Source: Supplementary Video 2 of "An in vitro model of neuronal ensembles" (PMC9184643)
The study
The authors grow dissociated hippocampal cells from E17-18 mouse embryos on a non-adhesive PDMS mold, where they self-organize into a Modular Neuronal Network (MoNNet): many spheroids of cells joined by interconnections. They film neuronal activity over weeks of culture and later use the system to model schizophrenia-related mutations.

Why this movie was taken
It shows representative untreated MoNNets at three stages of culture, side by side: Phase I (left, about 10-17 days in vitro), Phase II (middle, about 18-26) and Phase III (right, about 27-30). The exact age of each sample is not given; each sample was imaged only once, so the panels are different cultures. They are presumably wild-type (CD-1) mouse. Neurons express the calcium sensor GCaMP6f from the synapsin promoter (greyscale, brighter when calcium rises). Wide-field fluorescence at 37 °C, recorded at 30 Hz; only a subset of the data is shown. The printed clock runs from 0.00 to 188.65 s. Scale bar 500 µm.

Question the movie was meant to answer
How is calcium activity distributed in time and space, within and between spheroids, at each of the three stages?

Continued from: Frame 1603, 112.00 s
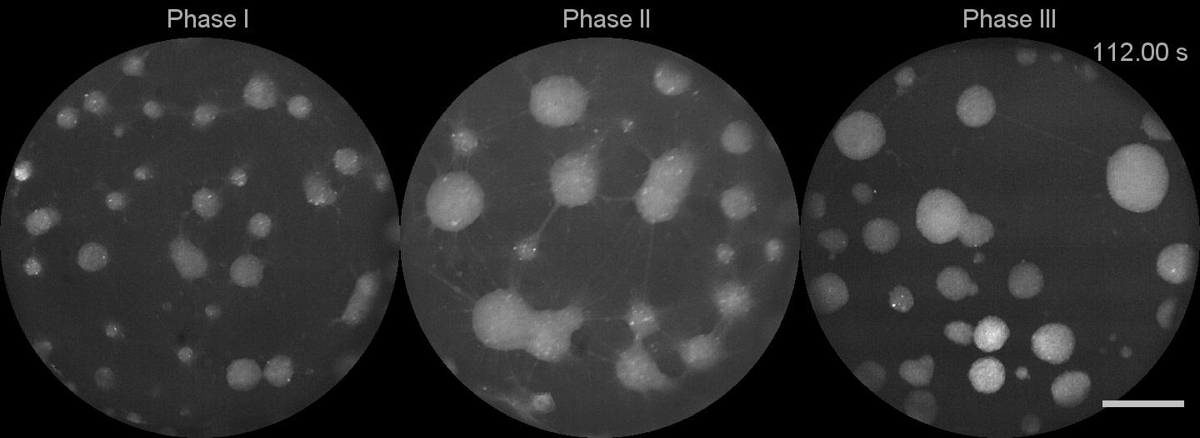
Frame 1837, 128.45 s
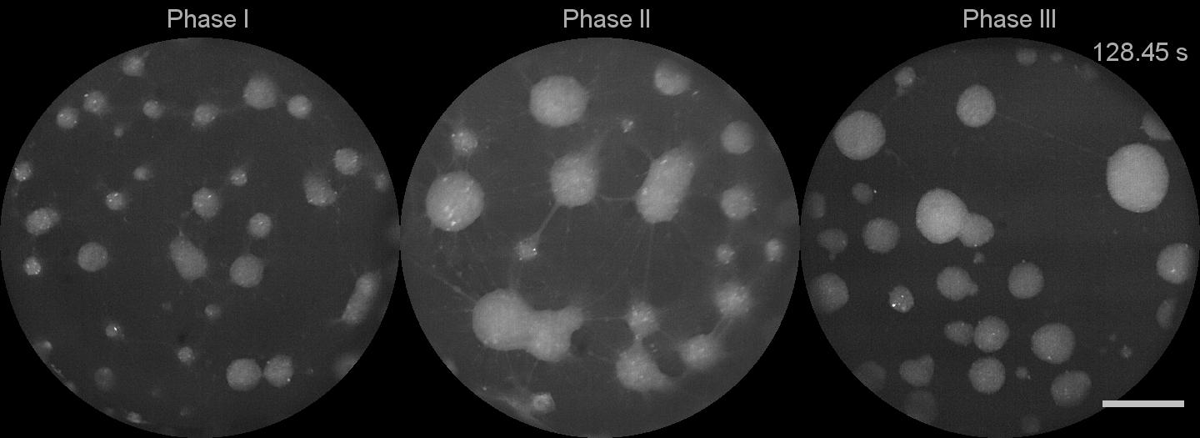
The Phase III burst spreads beyond its lower-group core, then ends. By 112.35 s, 0.35 s after the core, both flanking spheroids are fully bright, so they were slightly later rather than only partly recruited. Spheroids at both the left and right edges, about a millimetre from the core, have joined by then too, with several along the lower rim. One central spheroid and the tiny one beside the fused pair also fire briefly, while another central spheroid about as close, the upper group and the fused pair stay at rest. That selectivity again favours axonal wiring over diffusion, and the wider membership than at 47.6 s shows that the module can recruit partners when they are excitable.

The core changes from diffuse glow to sharply marked somata, as in Phase II bursts, consistent with neurites signalling before cell bodies. Most extra calcium signal is gone by 117.60 s and rest is nearly reached by 120.40 s, with no further shared burst by 128.45 s.

Phase II neurons keep firing sparsely, with somata standing out in the large left spheroid by 128.45 s, but the network does not ignite. In Phase I the left-edge flash ends by 114.80 s, the coupled lower spheroids flash together near 118 s, and a left-edge spheroid fires near 122 s.

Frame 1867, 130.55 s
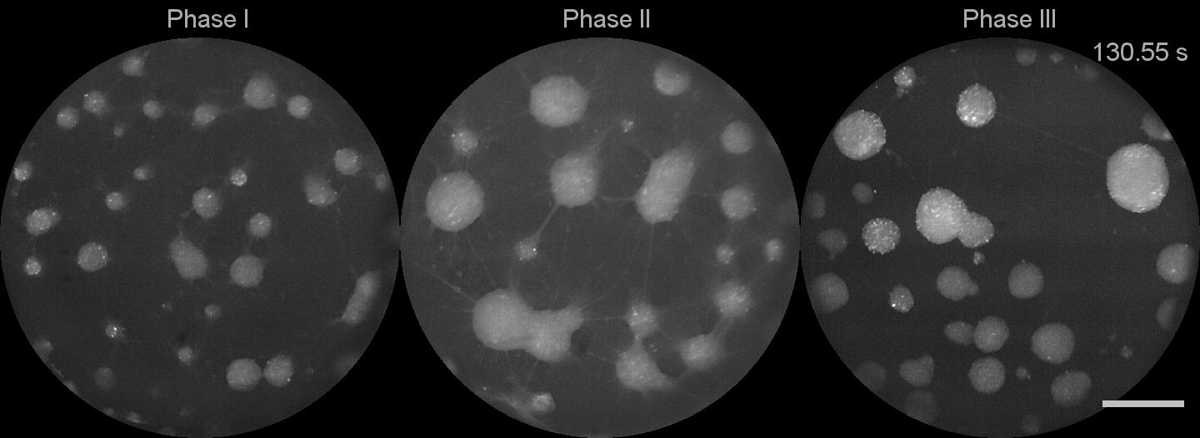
The Phase III network ignites its upper group again, about 34 s after that group's last burst, now with the fused pair and the spheroid beside it. The strand-linked pair leads, brightening faintly at 128.80 s with a hint in the small upper-edge spheroid. By 129.15 s the whole upper arc and the fused pair are bright, fast enough for axonal relay between strongly coupled spheroids. Diffuse GCaMP glow breaks into separate somata by 129.85 s, and much of the extra signal is gone by 130.55 s, so synchronous firing was brief.

The fused pair skipped upper-group bursts about 20 s after its own last firing, but joins here after about 54 s. That fits slow recovery from depression, though it also joined after about 23 s. The lower group stays at rest, so each module can fire without the other. The tiny spheroid beside the pair fires too. It has now fired with the fused pair and with the lower group, so it may receive input from both, but its firing does not by itself carry activity across.

In Phase I, one small left-edge spheroid flashes alone near 129 s; Phase II still does not ignite.

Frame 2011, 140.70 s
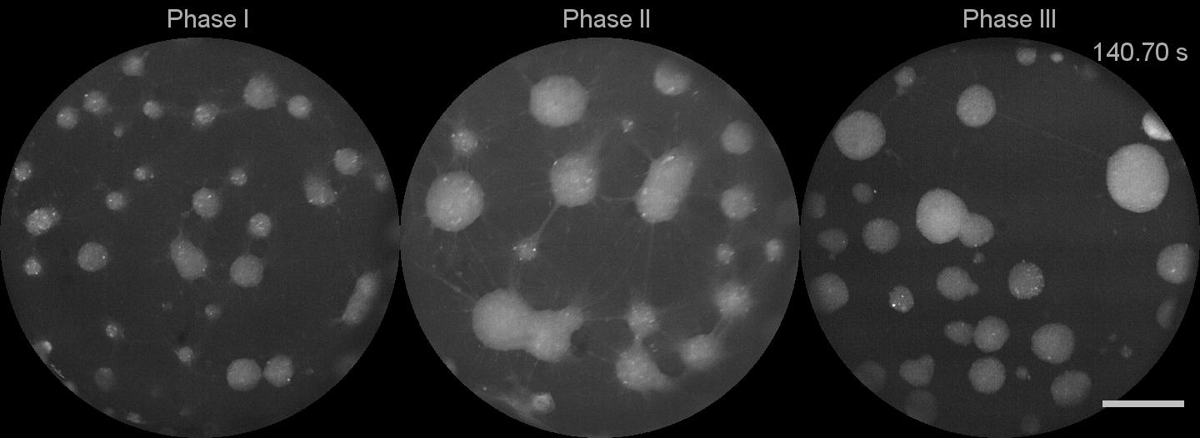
The Phase III network drops from shared firing to smaller events. Its upper group and fused pair lose most of their extra calcium signal by 132.30 s and rest by about 134 s. The self-paced central spheroid then fires alone from about 137.9 s, some 34 s after its last flash, and by 140.70 s only scattered somata remain raised, so its recurrent burst again ends without igniting its neighbours. By then a spheroid at the upper right edge has lit up, and two small ones along the upper edge are beginning to rise, the same trio that flashed near 60 s. Their repeat suggests a third small module. The large spheroid almost touching the first has scarcely risen at this instant, so whether the trio can drive it is still open.

In Phase I, several small left and lower spheroids flash near 134 s. Two left-edge neighbours then brighten together near 136.9 s, with a weaker rise in a third, and fade by 138.95 s. Such local co-firing suggests a small coupled group, though chance overlap remains possible.

Phase II keeps firing sparsely, with somata brightening in the elongated spheroid by 138.95 s. No shared burst has been seen since about 70 s, so the earlier 30 s interval was not a fixed rhythm.

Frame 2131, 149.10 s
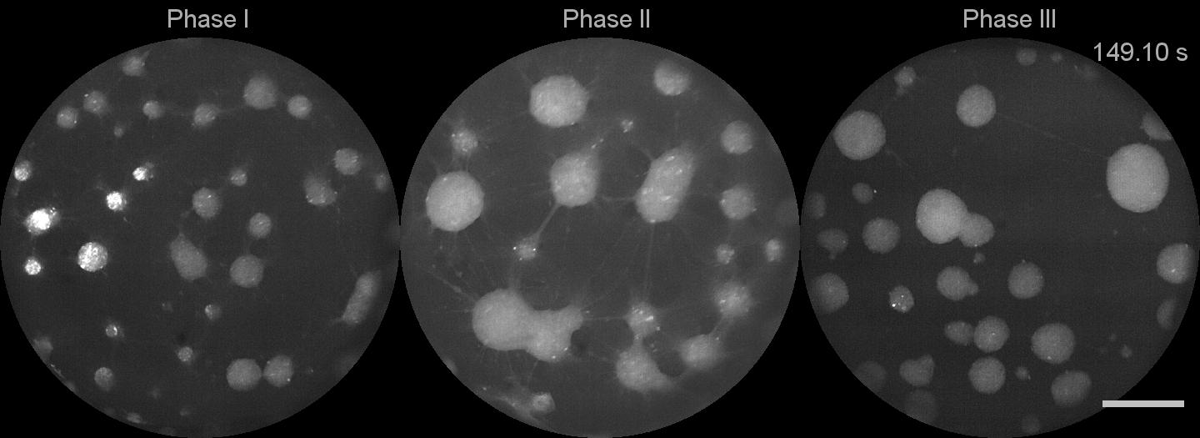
The Phase I culture now fires repeatedly as a coupled left-hand group, strengthening the case for a real group there. Two small lower spheroids brighten by 142.10 s, and three left-edge spheroids join by 143.50 s. All dim, then most brighten again by 146.30 s with the large round neighbour and an inner spheroid. The left-edge spheroids flare once more at 149.10 s, while the lower pair drops out. Reignition within about 3 s suggests that synapses recover quickly or that firing persists between peaks, with each pulse probably recruiting partners as excitation sums. The central spheroids stay quiet.

In Phase III, the upper group bursts at 141.05 s, 0.35 s after the upper right edge spheroid, and one left-edge spheroid follows by another 0.35 s. The edge trio may therefore have triggered it, although its flash near 60 s, about 8 s after the previous upper burst, recruited nothing. The fused pair, which fired about 12 s earlier, stays at rest, consistent with incomplete recovery.

Phase II somata flicker widely near 146.30 s. By 149.10 s most spheroids have begun to rise together, most strongly the large left, top and central ones, so this looks like shared ignition rather than more sparse firing.

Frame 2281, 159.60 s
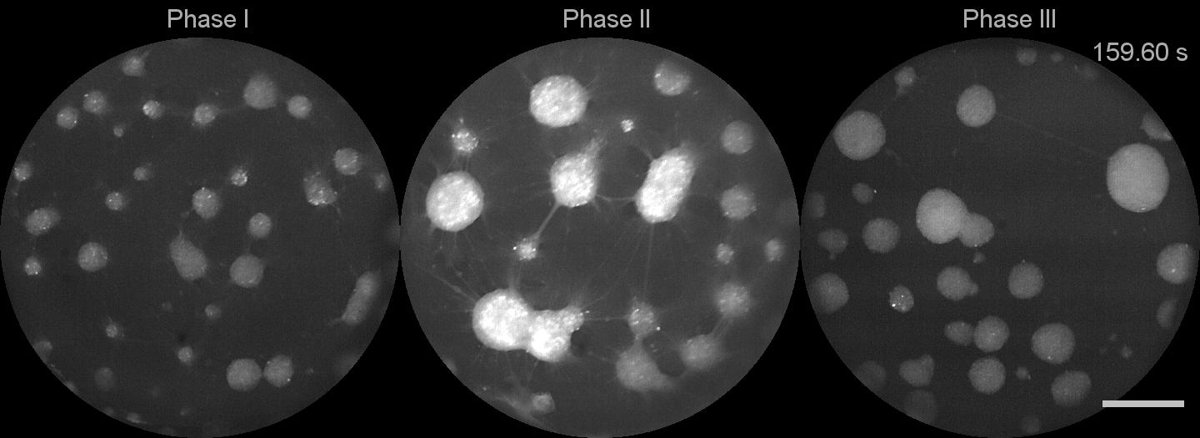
The Phase II network ignites its third shared burst, about 80 s after the second, then partly fires again about ten seconds later. By 149.45 s nearly every spheroid is bright, and most are saturated, including the large left one and the merged pair. Both only partly joined last time, when they had been active until a few seconds before. Now they have rested for more than a minute, which supports recovery from depression as a control on recruitment. Most somata have lost much of their extra calcium by 157.85 s, but the merged pair again pulses about once a second instead of relaxing.

At 159.60 s one of these pulses is shared: the merged pair and the large left, top, central and elongated spheroids brighten within 0.35 s, together with the small one on the thick cable, while the right-edge chain and lower spheroids keep fading. The chain also lagged in the second burst, so it looks like a separate module. This weaker reignition shows that recovery need not be complete, and the pair's continued firing may have driven it.

Phase I's left group quiets by 157.85 s, its round member last; a small inner spheroid stays active from about 153 to 159 s. Phase III shows no shared burst, only a lone flash in a small upper-edge spheroid near 154 s.

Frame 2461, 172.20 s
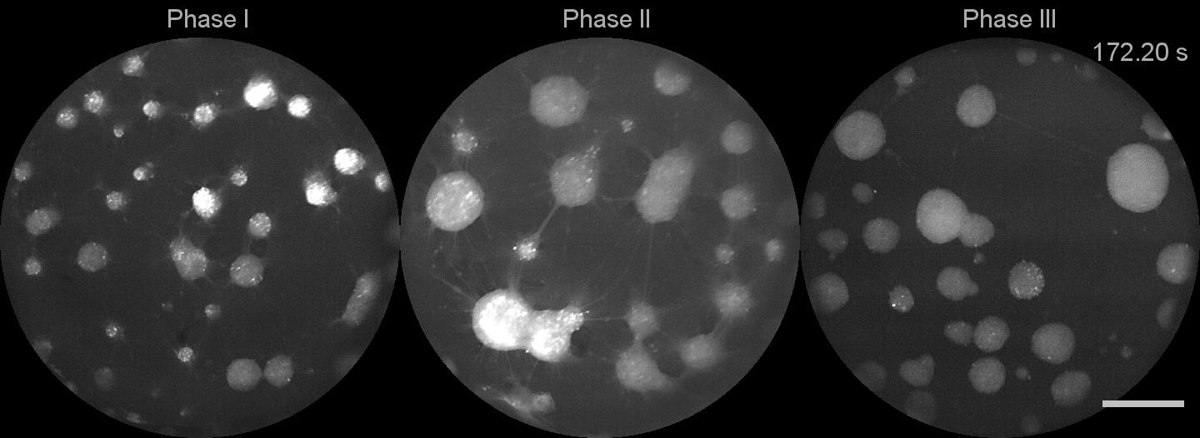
The Phase I network produces its most synchronous wide event so far, and activity again reaches the central group late. Small left, upper and lower spheroids flash at 161.70 s and fade. At 167.65 s the upper-right pair begins to rise, and 0.35 s later right-hand, upper-left and small inner spheroids are bright together. The upper-left and inner members then fade and pulse again near 171.5 s, while the right ones stay bright. A central spheroid climbs gradually from 168 s and is bright by 171.5 s, while its larger neighbours rise only weakly. The same late place as near 84 s suggests a consistent route, probably weak synapses summing over seconds.

In Phase II, calcium falls in most spheroids, but the merged pair keeps pulsing about once a second without returning to rest, and a strong pulse at 172.20 s brings much of it near saturation. The small spheroid strung to it and the large left one rise with that pulse, yet the central one at the thick cable's far end barely responds, so conspicuous wiring does not guarantee recruitment. Firing this sustained argues against depression alone as the limit on the pair.

In Phase III, the large right spheroid fires alone near 162.5 s while its strand-linked partner and the strand itself change little, so that link does not always carry activity across. The self-paced central spheroid fires alone at 170.10 s, leaving speckled somata.

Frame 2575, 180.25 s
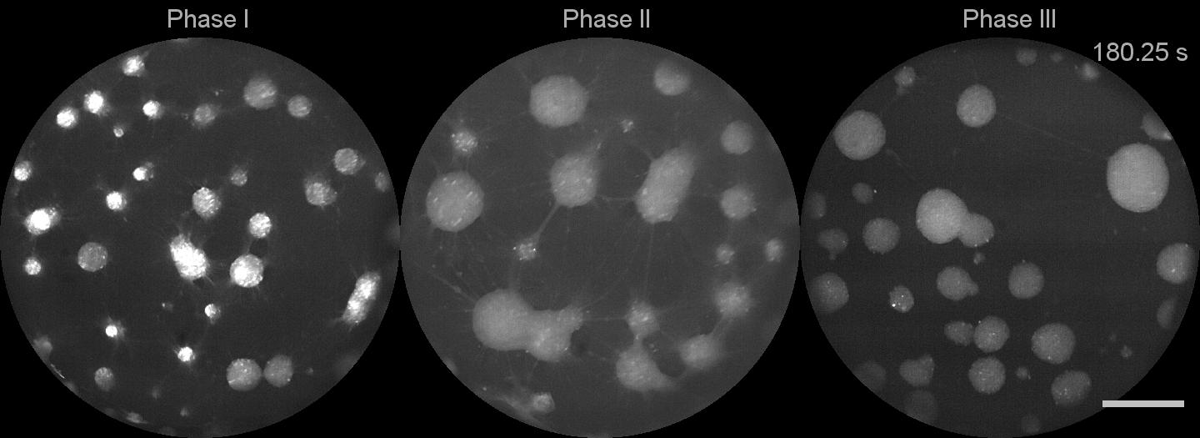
The Phase III network fires its widest burst yet, joining modules that had ignited separately. At 172.55 s the strand-linked pair, the small upper-edge spheroid and the fused pair rise first; by 172.90 s the lower group and most left- and right-edge spheroids have followed. The modules are therefore separable but share links, and the upper one led here. Most members had gone about 30 s or longer without a seen burst, which suits recovery from depression broadening recruitment, but the large right spheroid had fired only 10 s earlier and still joined. The self-paced central spheroid that had just fired alone stays at rest, as it has in every shared burst, so it is probably poorly connected; the upper-edge trio also stays out. Somata stand out by 175.00 s, and most extra calcium is gone by 177.45 s.

Phase I advances in shared steps. At 176.75 s the lower spheroids and the elongated right-edge one jump as the right-hand ones begin to fade, and the central group builds up, the elongated central spheroid strongly by 178.85 s. At 179.9 s about twenty spheroids across the left, upper, lower and central groups rise within 0.35 s, its broadest synchrony so far. The round left spheroid rises only weakly.

In Phase II, the merged pair dims by 173.60 s, rebounds weakly near 175 s, then relaxes to a smooth glow by about 178 s, so its rhythmic firing ends in diminishing pulses.

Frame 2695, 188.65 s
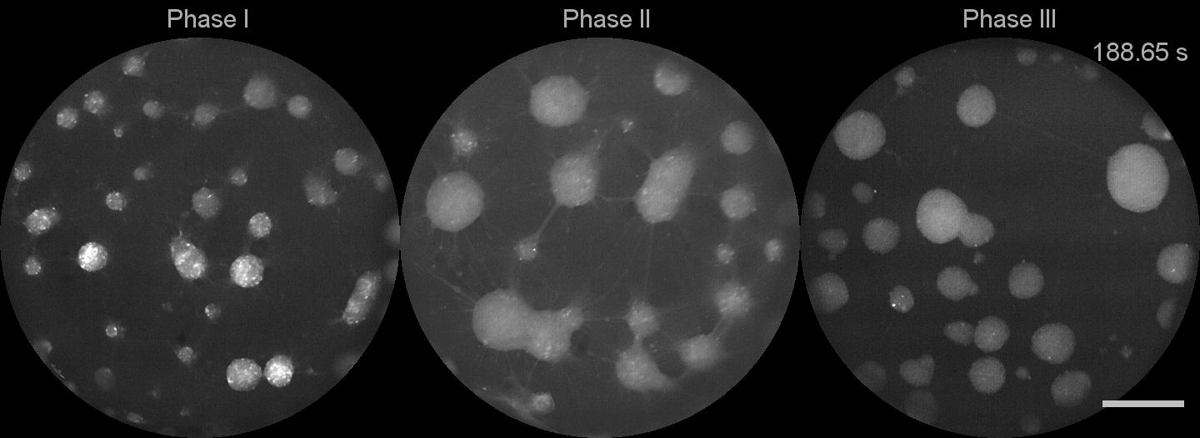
The Phase I culture fires in repeated pulses that recruit late members before the activity wanes. Pulses recur about every 2.5 to 3 s: small left and lower spheroids, bright at 180.25 s, dim and then brighten again at 183.05 s, and several upper-left ones pulse once more near 185.5 s. The elongated central spheroid stays bright through these pulses, which suggests that it is coupled to them. The touching lower pair ignites together at about 182.7 s, and its right member stays bright longer. The round left spheroid, only weakly active before, brightens by 185.85 s and peaks near 187 s, again last in its group. It probably needs several pulses of summed input. Most others are fading by 188.65 s.

Phase II shows only sparse firing and Phase III rests, so the wide burst left no visible reverberation.

Across these samples, Phase I relays activity between groups in abrupt steps seconds apart, Phase II alternates sparse firing with broad bursts and sustained local pulsing, and Phase III fires brief, separable modules that sometimes merge. Age is one explanation, but each phase is a single culture here.

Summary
Hippocampal neurons in each spheroid probably excite one another through recurrent synapses, and axons in the connecting strands carry firing to other spheroids. GCaMP6f reports the resulting calcium rise, which outlasts the spikes.

The Phase I culture began with single small spheroids flashing every few seconds, and a lower group was already co-firing from 26.6 s. From 59 s larger groups joined in abrupt steps: right-hand spheroids at 59 s, upper ones at 64 s, left ones at 68 s and central ones at 85 s. A second such sequence ran from 168 s to the end. The Phase II culture alternated sparse somatic firing with broad bursts near 37, 67 and 149 s. After the first and third, the merged pair went on pulsing about once a second for some 25 s, and a pulse at 159.6 s re-recruited several neighbours. The Phase III culture fired brief bursts: its upper group ignited without the lower near 5, 24, 51, 75, 95, 129 and 141 s, and the lower without the upper near 48 and 112 s. Both joined near 173 s. One central spheroid fired alone every 32 to 35 s, at 35, 69, 104, 138 and 170 s, and never joined a shared burst. Depression and recovery may shape who joins, but recruitment did not follow rest time consistently. In small hippocampal microcultures, bursts reverberate for seconds and are followed by a long refractory period attributed to vesicle depletion (PMC4446271).

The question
The movie answers partly. Within spheroids, many cells brighten together at every stage, although sparse firing also occurs. Between spheroids, Phase I activity is local or passes between groups in steps seconds apart (64.40, 84.70 and 179.9 s), Phase II bursts recruit most spheroids within 0.35 s (37.10 s), and Phase III activity is brief and modular (94.85, 112.00 s), with single-spheroid events (140.70 s) and one wide merger (172.9 s). The study's film of isolated spheroids supports the role of connections: in its Phase III panel spheroids fire one by one with almost no correlation (mean about 0.02, against 0.38 here). In its bicuculline film, every measured spheroid fires together after the drug, so inhibition probably helps keep groups separate. The differences between panels are clear for the cultures shown. Attributing them to age is not secure, because each stage is one separate culture differing in spheroid size and visible wiring, filmed for about three minutes. Firing order is resolved only down to about 0.35 s: the upper module led the 173 s merger, but the order of firing inside each module is mostly hidden.

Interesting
First, Phase III groups ignite separately yet sometimes merge. This could mean strong wiring within groups and weak, state-dependent links between them. I am confident of the separate ignition, less of its cause. The strand between two upper spheroids brightens in each of their shared bursts but little when the large one fires alone at 162.5 s. Cutting strands or optogenetically stimulating one spheroid, then analysing the full 30 Hz data, would test it.

Second, several bursts begin as diffuse glow and resolve into bright somata. Neurites may gain and lose calcium before cell bodies. Saturation cannot be the whole reason, because the large Phase III spheroid does this while hardly saturating, but scattered light could mimic it, so confidence is low to moderate. Light-sheet imaging comparing soma-targeted with cytosolic GCaMP would separate them.

Third, Phase I groups rise within 0.35 s of one another inside a step, yet wait seconds between steps, and the central group comes late both times. Axonal relay is fast enough within steps; the pauses could be weak synapses that need summed input, or higher thresholds in the late groups. Confidence in the steps is high, in their cause low. Longer recordings, stimulation of upstream spheroids, and partial AMPA- or NMDA-receptor block would test this.

